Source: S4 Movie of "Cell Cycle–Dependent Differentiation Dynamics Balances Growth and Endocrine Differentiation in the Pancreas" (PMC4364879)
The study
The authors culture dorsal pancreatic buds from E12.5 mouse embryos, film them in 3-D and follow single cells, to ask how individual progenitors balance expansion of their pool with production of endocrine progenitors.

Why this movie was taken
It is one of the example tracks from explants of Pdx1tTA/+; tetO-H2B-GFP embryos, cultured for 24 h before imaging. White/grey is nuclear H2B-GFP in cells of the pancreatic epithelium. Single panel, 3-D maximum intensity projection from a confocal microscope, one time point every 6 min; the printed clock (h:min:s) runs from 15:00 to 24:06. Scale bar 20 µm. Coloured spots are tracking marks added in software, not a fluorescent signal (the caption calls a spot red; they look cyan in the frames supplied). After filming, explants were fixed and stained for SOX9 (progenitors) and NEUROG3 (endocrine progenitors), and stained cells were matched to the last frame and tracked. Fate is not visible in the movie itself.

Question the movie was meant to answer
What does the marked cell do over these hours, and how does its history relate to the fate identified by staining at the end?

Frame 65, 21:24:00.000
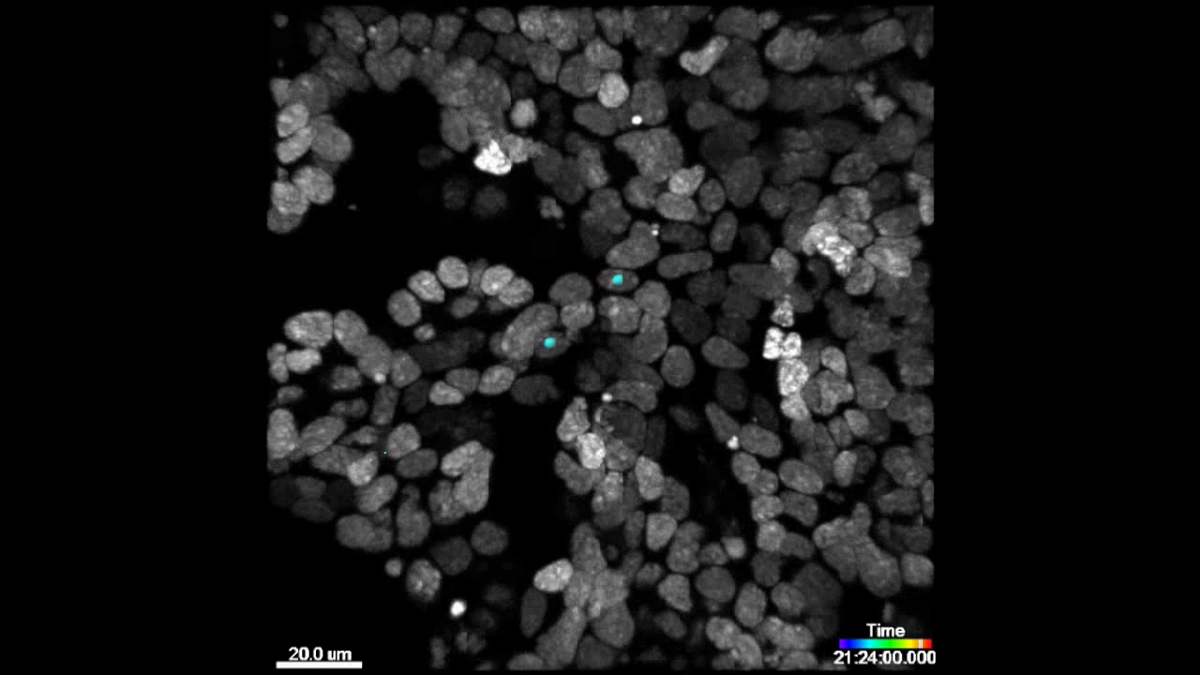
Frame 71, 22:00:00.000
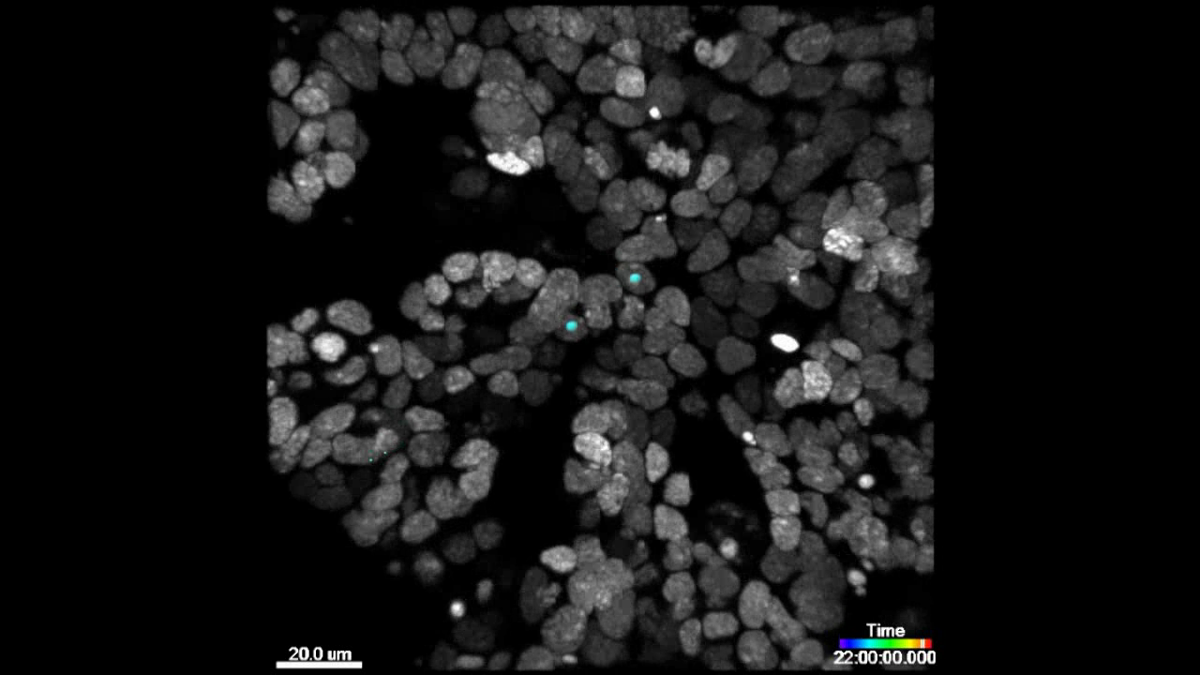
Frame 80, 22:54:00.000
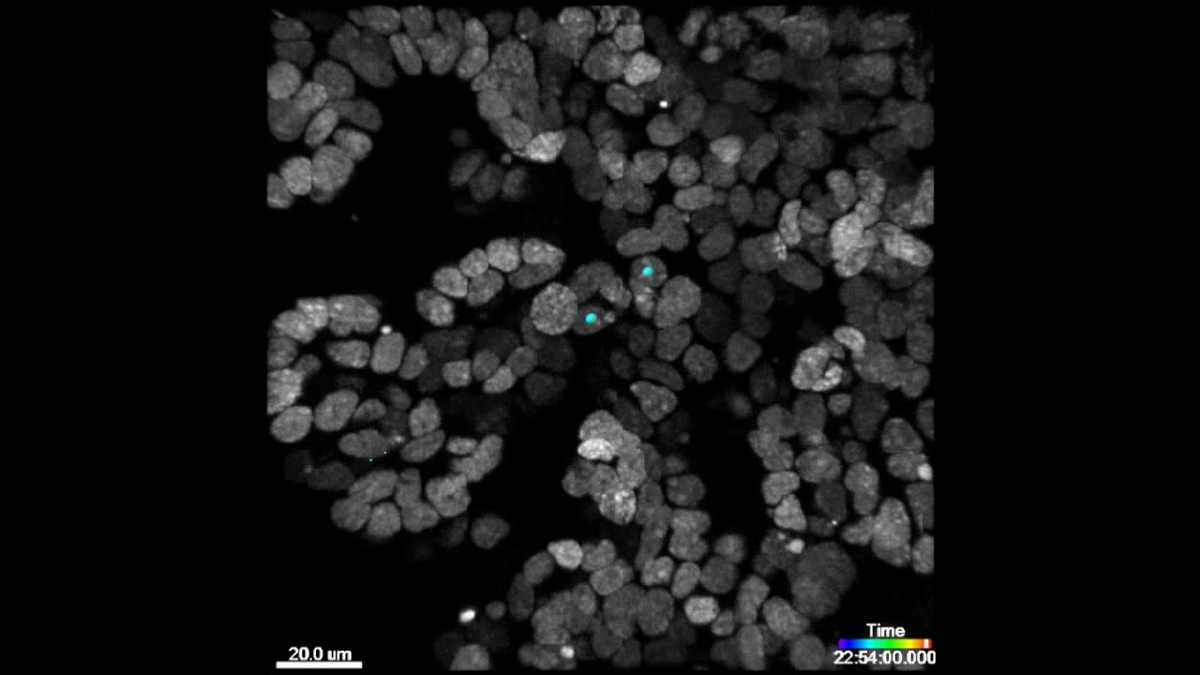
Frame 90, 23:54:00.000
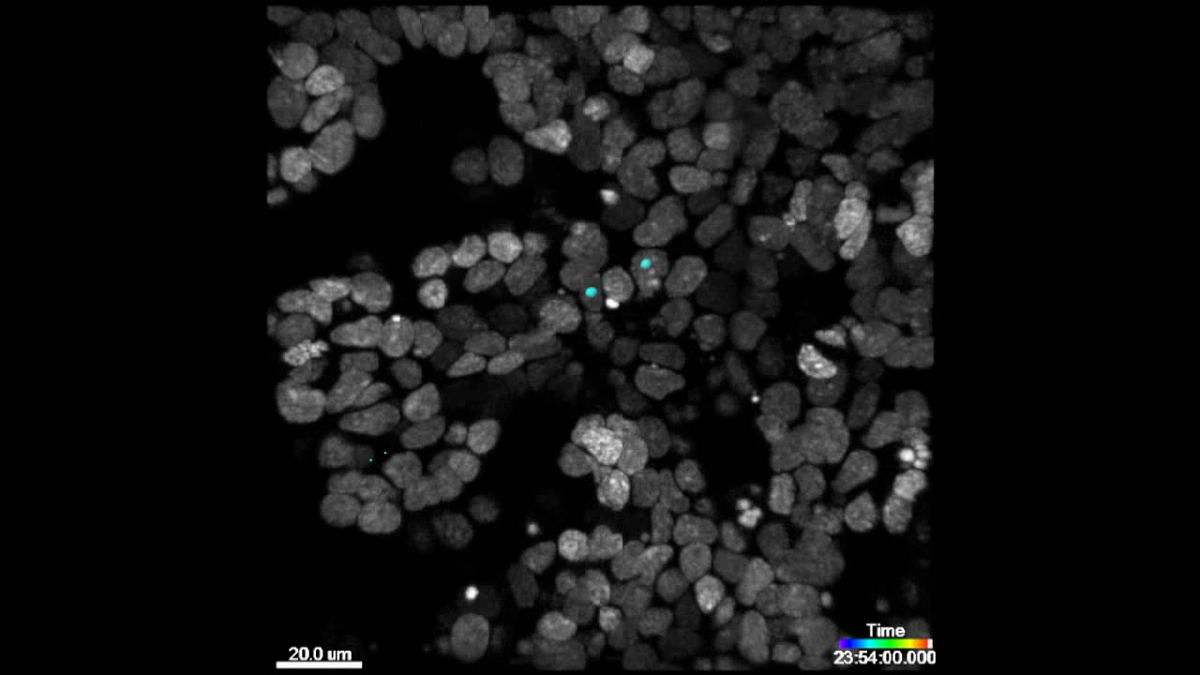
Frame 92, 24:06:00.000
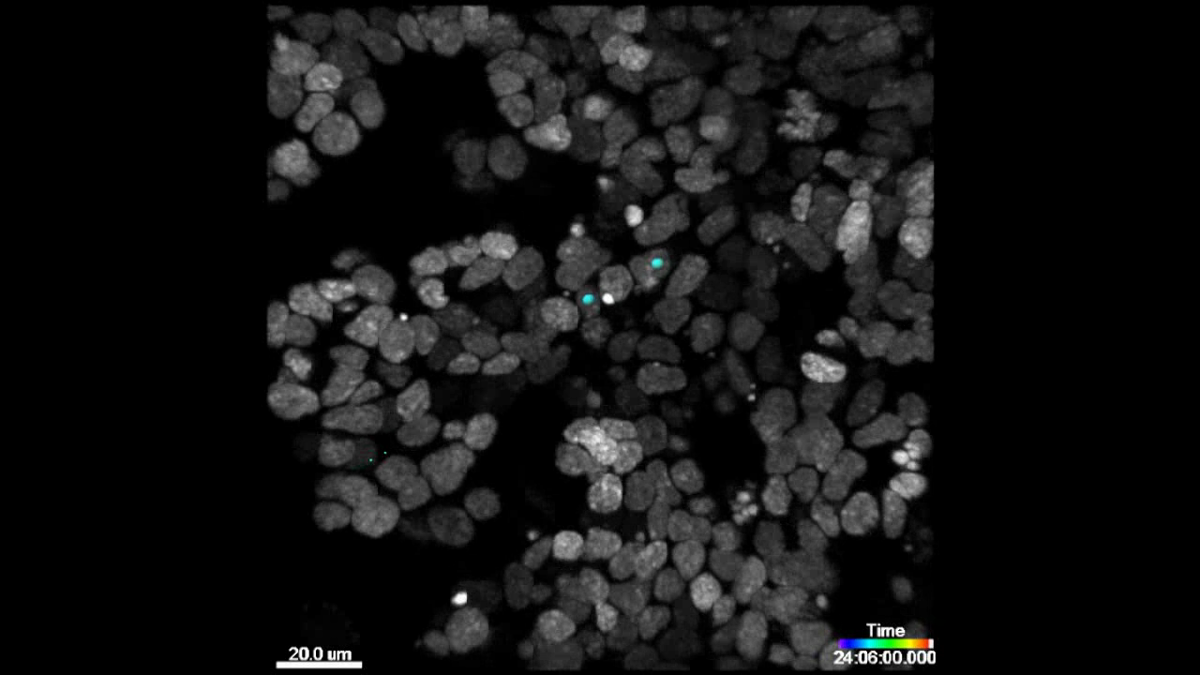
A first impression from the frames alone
A nucleus beside a vanishing dying cell becomes C-shaped and stays that way: possible engulfment by an epithelial neighbour. Seen: a lobed nucleus becomes a ring at 21:42 and a smooth dense body by 22:00. It shrinks at 22:12 and is gone by about 22:24-22:30. The bright nucleus just below it is compact at 22:30, curves around a dark space by 22:36-22:48, and still has a dark cleft in bright chromatin at 23:18-23:54 without fragmenting. Known: in other systems, a cell holding a large phagosome or an engulfed cell can have its nucleus pressed into a crescent. Inference: the neighbour may have taken up the corpse, so the C shape marks a phagocyte and not a dying cell. The notes treated the disappearance and the C shape as separate events; their order and closeness suggest a link. Deformation by an unlabelled neighbour, or two overlapping nuclei in projection, remain possible.

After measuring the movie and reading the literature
The "C-shaped nucleus" is two passing nuclei
In a film of cultured embryonic mouse pancreas a dying cell's dense nucleus fades from view, but the lasting "C-shaped nucleus" near it proves to be two separate nuclei sliding past each other about 17 micrometres away, so nothing in the film shows that this neighbour swallowed the dead cell.

The tests that would settle engulfment, z-planes and a membrane or phagosome label, are not available. What follows rests on projected nuclei, and on a single event.

The first reader saw a nucleus condense and vanish while the bright nucleus below it curled into a lasting C, and proposed that the C marked a cell that had swallowed the corpse.

The dying body is there. A lobed nucleus becomes a ring at 21:36-21:42 and a smooth saturated body at 21:48; it shrinks from 20 to 7 µm2 and is gone at 22:24. Mitoses in the same film look different. Apoptosis is an inference from shape.

The lasting C is not there. At 22:36-22:48 the outline is made by a bright crescent and a paler nucleus beside it. They overlap again for about three frames, then part: in 9 of 9 frames from 23:18 to 24:06 the "cleft" falls to 2-9 against nuclear means of 99-138. The upper nucleus leaves view and the lower one ends as an oval of solidity about 0.95. The first reader's own refutation test is met: the C resolves into two nuclei.

Geometry also argues against uptake by this cell. The body was 10 µm away at 22:00, moved off, and faded at 17-18 µm, with under 1 µm of field shift in that step. Being within 20 µm of a dense body is ordinary here: 44% of random nuclear pixels at that time are.

Other sites do not support a rule. Besides this one, two dense bodies could be followed to a real loss. At one, no nucleus became C-shaped; at the other a C-like outline again proved to be two overlapping nuclei. A real crescent against a paler nucleus occurs near the top at frames 46-58 with no dense body between the pair, although a dense body lay 13-17 µm away, so it is not a corpse-free control. S3 is a weak control, and no other movie was tested.

What is seen is one nucleus bent for about an hour beside another. Its cause is untested; moulding in a crowded tissue is the likely reading, and is known in fly epithelium (PMC11450824). Where the corpse went is unknown; my earlier argument from corpse lifetimes is withdrawn.

The paper mentions dead cells, attributing death to culture, and nothing on clearance; Fig 1J-N do not show the event.

Verdict: dying body and temporary crescent confirmed; lasting C a projection misreading; engulfment by this neighbour not supported (about 2%).

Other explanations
1. Corpse engulfed by the bright-nucleus cell (about 2%). For: order in time, same neighbourhood, and a real temporary crescent. Against: body recedes from 10 to 18 µm before fading; no bright body in the concavity; the lasting cleft lies between two nuclei.
2. Corpse taken up by some other, unlabelled cell (open; perhaps 20-30%, and compatible with the best explanation). For: it shrinks and dims within 12-18 min. Against: no eater is visible; leaving the imaged depth or shedding fits equally. Its short life does not decide this: of 22 tracked dense bodies only 4 lasted 15 frames or more, and most tracks were 3-12 frames, many because of detector dropout.
3. Mitotic figure rather than a dying nucleus (about 5%). For: the ring at 21:42 and bar-like body resemble prometaphase and metaphase. Against: the mitoses compared in this film keep rough texture and give daughters that decondense; this body is smooth, shrinks and leaves none. A daughter could leave the volume.
4. One lobed or dying bright nucleus (about 2%). Against: two separate objects, neither fragments.
5. Splice, focus or exposure artefact (about 3%). The jump is at frame 46; mean brightness falls smoothly from 41.2 to 35.5 over frames 71-92.

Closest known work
PMC11450824 (opened) is nearest to what is really seen: packed nuclei in Drosophila epithelium deform and disperse as cells change neighbours. Same: nuclei bending in a crowded, moving epithelium. Differs: fly germband, not mouse pancreas. What is left as new is at most one more example, so nothing of note.
PMC8085119 (opened): mouse blastocyst cells engulf apoptotic neighbours (over 20%). Nearest to the first reader's idea; it has membrane and internalisation evidence, absent here.
PMC7563411 (opened): in entosis the outer cell has a crescent nucleus around a vacuole. Here no inner body or vacuole is seen.
PMC7538155, PMC6695441, PMC11390485: abstracts only, not opened.

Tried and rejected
Engulfment by path and distance. Single C-shaped nucleus, by segmentation and gap profile; the watershed leaks into neighbours at frames 72-77 and 86-87, so those areas are not used. Mitosis, by comparison within the film. Splice or exposure change at these frames. Crescent detector: code error; rerun found the target at frames 78, 84 and 87, missed it at 81, and gave many false or merged hits, so it locates examples but gives no rate. Dense-body tracker: my first report quoted only the 15-41-frame tracks as evidence that this body left the volume; in a check most of the 23 tracks lasted 2-9 frames, and a looser rerun gave 4 of 22 at 15 frames or more, so that argument is withdrawn. Corpse-then-crescent test at other losses: 0 of 2.

